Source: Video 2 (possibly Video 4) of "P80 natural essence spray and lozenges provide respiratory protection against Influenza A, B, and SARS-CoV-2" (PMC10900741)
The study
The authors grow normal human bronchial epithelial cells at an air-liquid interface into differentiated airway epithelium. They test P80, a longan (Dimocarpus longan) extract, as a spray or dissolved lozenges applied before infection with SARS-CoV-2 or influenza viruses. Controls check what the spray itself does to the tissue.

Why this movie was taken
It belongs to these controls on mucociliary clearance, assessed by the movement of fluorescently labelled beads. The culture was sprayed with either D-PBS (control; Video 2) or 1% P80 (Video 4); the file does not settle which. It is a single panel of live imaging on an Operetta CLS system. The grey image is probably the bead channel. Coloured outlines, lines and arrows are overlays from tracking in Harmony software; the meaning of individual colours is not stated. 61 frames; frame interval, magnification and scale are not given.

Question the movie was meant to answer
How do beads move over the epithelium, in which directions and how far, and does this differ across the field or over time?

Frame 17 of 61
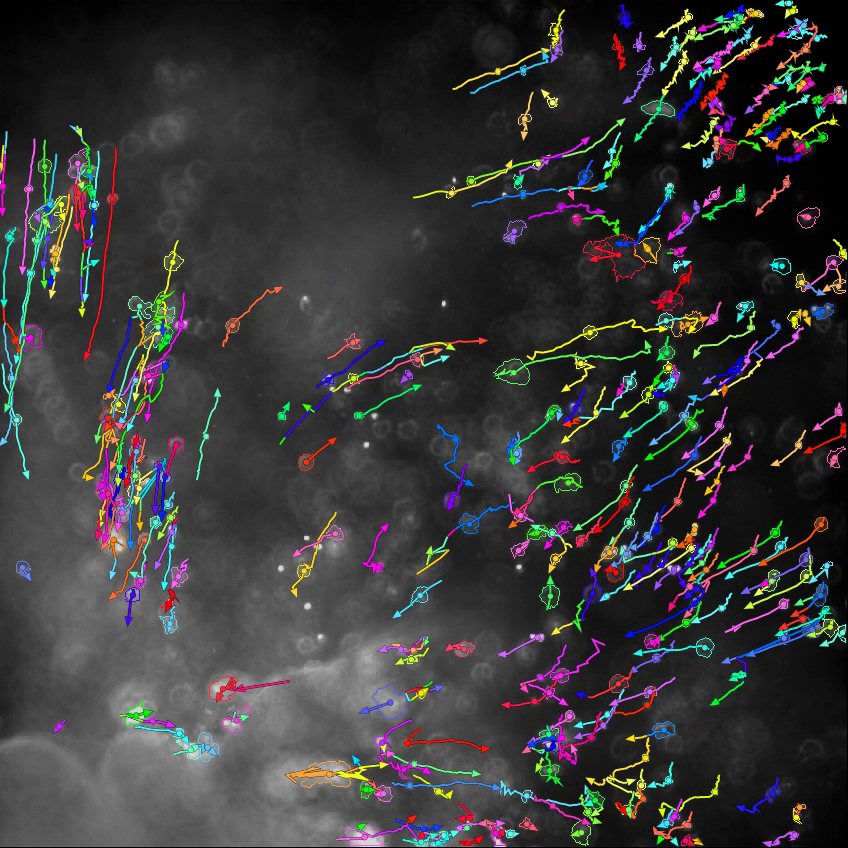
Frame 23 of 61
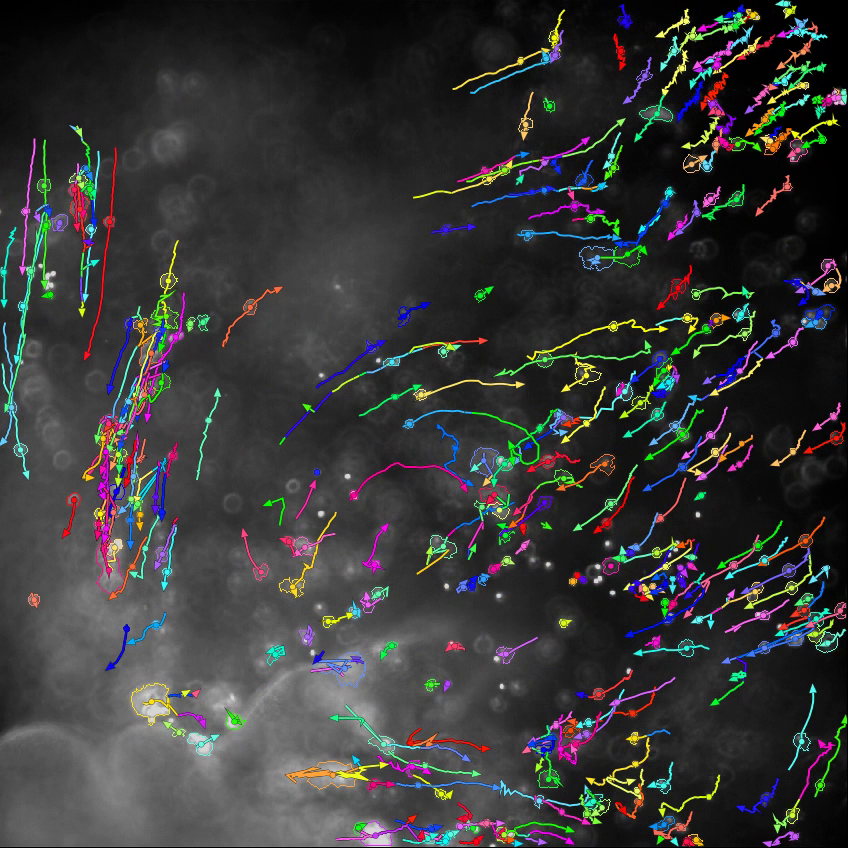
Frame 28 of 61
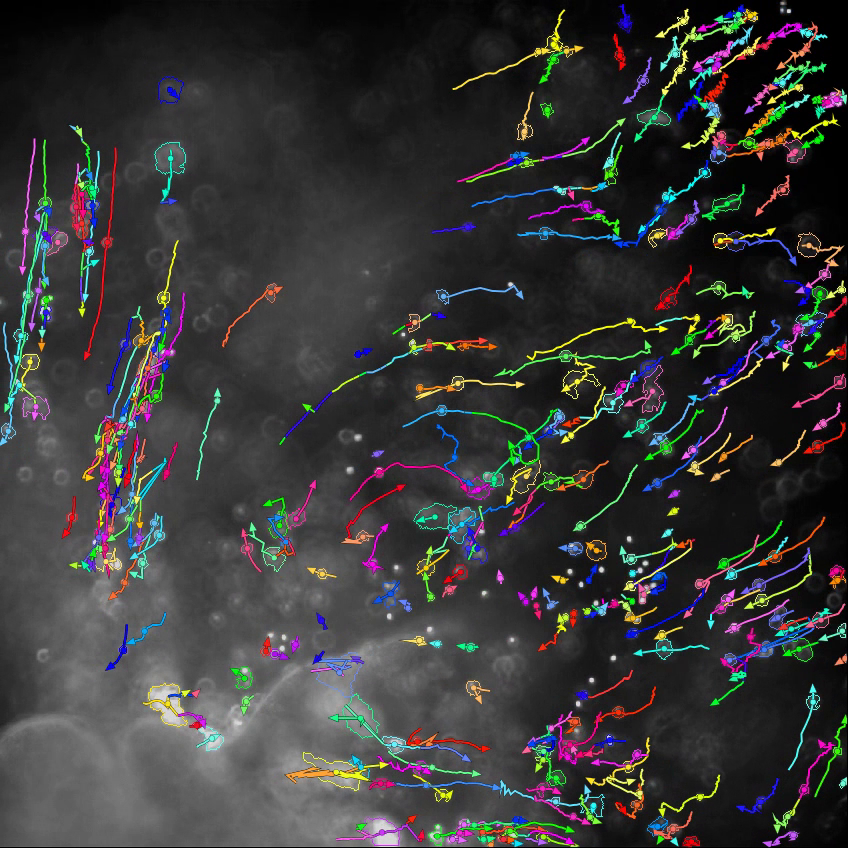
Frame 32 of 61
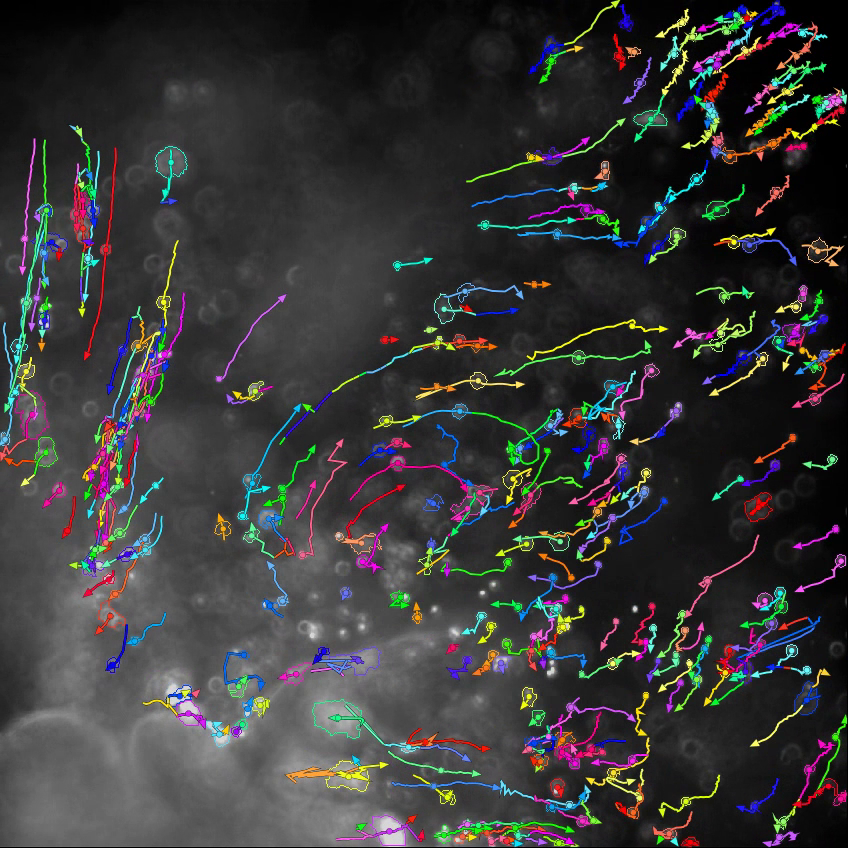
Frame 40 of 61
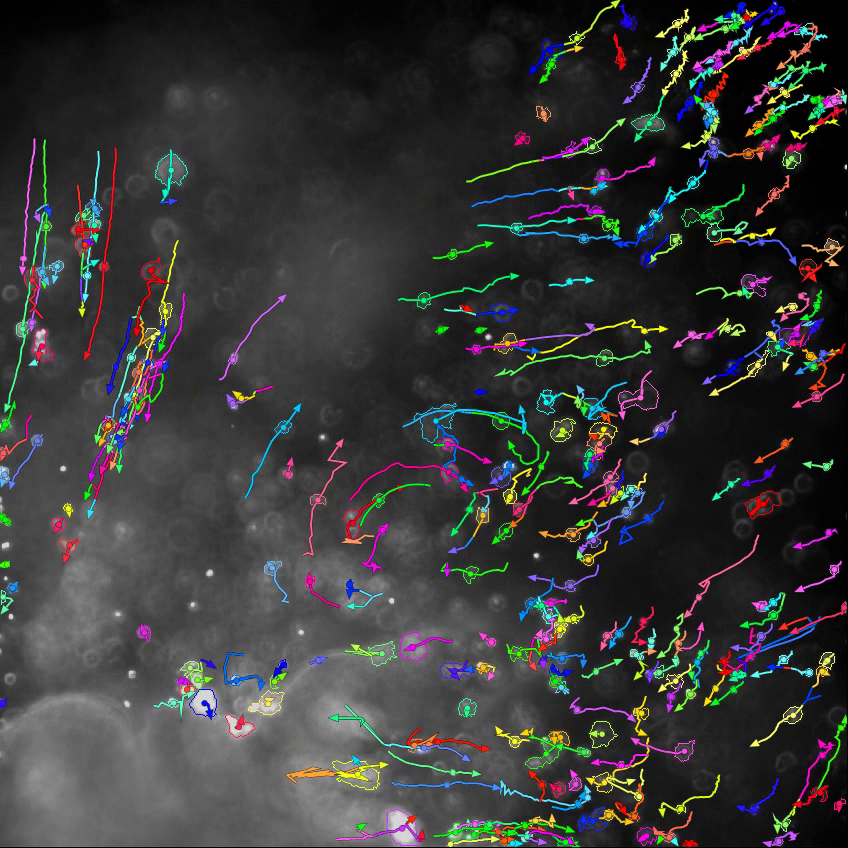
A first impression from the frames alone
The edge stream and the dense region alternate in speed. Seen: both edge lanes slow to about half as the first dense-region surge peaks (frames 29-32). They run fastest in frames 40-48 while the dense region nearly stalls, then slow again during the second surge. The relation is not perfect, because the inner edge lane and the dense region both speed up near frames 17-23. Inference: distant patches may be coupled, by incompressible fluid being redistributed in a closed volume, by one mucus raft pulled from two sides, or by drifting folds that open one channel and narrow another. Opposite changes in one frame argue against a simple timing error. Two cycles are too few to exclude coincidence.

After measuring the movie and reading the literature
Bead raft surges while left-edge lanes slow
In one airway culture a patch of beads surged and then stopped dead while most beads at the opposite edge slowed and later recovered, but this is two cycles in one recording and does not show that the two regions control each other; the edge beads follow moving tissue folds beside them more closely, and only in part of the movie.

The reader proposed that lanes at the left edge and a dense region across the swirl alternate in speed and may be coupled. The decisive tests, many cycles and a second comparable culture, cannot be run: there is one recording with two surges, and the other culture is nearly still over most of its field. Over the whole movie the two regions are uncorrelated.

What is seen is narrower. MOESM5 shows the same field without the tracking overlay, frame for frame. In the first surge 24 of 28 outer-lane and 21 of 27 inner-lane beads slowed while 21 of 24 dense beads sped up; signs reversed afterwards, and all 17 lane beads followed into the second surge slowed. These beads move together, so they are one event each, not many replicates. Detector-free velocimetry agrees, and the swirl arm between the regions keeps its pace, so the changes are not a timing fault. But both lanes are fast while the dense region is already accelerating, the inner lane is not significantly related to it (r -0.20), and the outer lane reaches only p 0.07 in the chosen window.

Brightfield offers more local readings. In surge 1, all 16 beads trackable through it peak at frame 31 and 15 stop in the same frame, 33, whatever their distance from the fold tip, just as the leading cluster is at that tip. This looks like a connected gel being reeled in and jammed; that mechanism is untested, because neither mucus nor cilia are resolved. It is not one rigid raft including the floating cells: they move at about half bead speed in surge 1 and are later drawn to the fold while beads below hardly move.

The lanes follow neighbouring tissue. From frame 17 outer-lane speed tracks the closing of the gap between two drifting folds (r 0.91), the inner lane less so (0.75). Against this, whole-movie values are only 0.31 and 0.35, and early in the movie the folds move without the lanes. Which drives which is unknown. Removing gap closing leaves opposite-sign residual relations to the dense region in the two lanes, so independent coupling is not supported.

Figs 1-4 contain no bead data; the supplement describes only particle speed, and its plot could not be opened. The nearest paper opened, PMC9060506, reports collective jerky transport by elastic mucus in CF pigs. What is left as new is one arrest beside a fold and one unproven pairing. The practical point is modest: in this recording bead speed depends on when and where it is sampled, and varies with tissue motion in its later part.

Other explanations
1. One viscoelastic mucus sheet pulled from two sides (about 15%). For: same-bead opposite changes; collective arrest; the upper-left fold nearly halts at 31-32. Against: zero-lag p 0.07 (outer), 0.64 (inner); after removing gap closing, partial r is -0.39 outer but +0.40 inner (after removing fold speed, -0.62 and +0.19); no linking strand seen; floating cells move apart from the beads.

2. Drifting folds set both flows, e.g. a closing gap squeezing the left lanes (about 15%, raised after measuring the gap). For: outer lane r 0.91 with gap closing; dense region -0.52 over the whole movie (p 0.01). Against: dense r is not significant in 17-59 (-0.56, p 0.09); lobe speed is flat through surge 1 (about 2.1-2.7 px/frame in frames 24-37); lanes ignore early gap closing; how a left gap would drive the right-hand raft is unknown.

3. Closed incompressible redistribution (about 5%). Against: upper swirl arm unchanged in surge 1 (r with dense 0.03, p 0.95); in-plane divergence positive in the surging patch (0.004-0.027 per frame). Depth is unmeasured, so vertical return flow is not excluded.

4. Tracking, selection, timing or drift artefact (under 5% for the speed changes themselves). Against: same-bead tracks, PIV, steady swirl arm. The fixed black mark appears in both cultures, so it tests the camera, not the stage.

5. Coincidence of slow signals over two cycles: not excluded; contained in the best explanation.

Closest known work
Nearest: PMC9060506 (passages opened). CF pig airways: particles advance, then abruptly recoil together, attributed to elastic mucus strands. Same: jerky, collective transport. Different: in vivo, gland strands, backward recoil; here forward surge and arrest near a fold in a human culture.

PMC5799192 (passages opened): mucus swirls in human bronchial cultures set by cilia organisation; the returned passages contain nothing on opposite speed changes between domains; not read in full.

PMC13635642 (passages opened): depth-dependent transport and debris entrained in cohesive upper mucus; no surge or arrest in passages read.

PMC4975472, PMC7242329: abstract openings only.

Left as new: one arrest event near a moving fold, and opposite speed changes of two regions in one recording, unproven as coupling. Seven searches of open papers found no match; that is not proof of absence.

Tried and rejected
Harmony selection as cause: rejected, though Harmony loses fast beads. Uneven timing: rejected (steady swirl arm). Strict anti-phase: rejected over the full movie. Dense region following the edge by 9-13 frames (rank r 0.65-0.69): not significant after lag search (p 0.11). Lanes riding the fold throughout: rejected. Beads and floating cells as one rigid raft: rejected; my first version claimed it. Coupling independent of the folds: partial correlations disagree in sign between lanes. Closed-layer redistribution: not supported in plane.

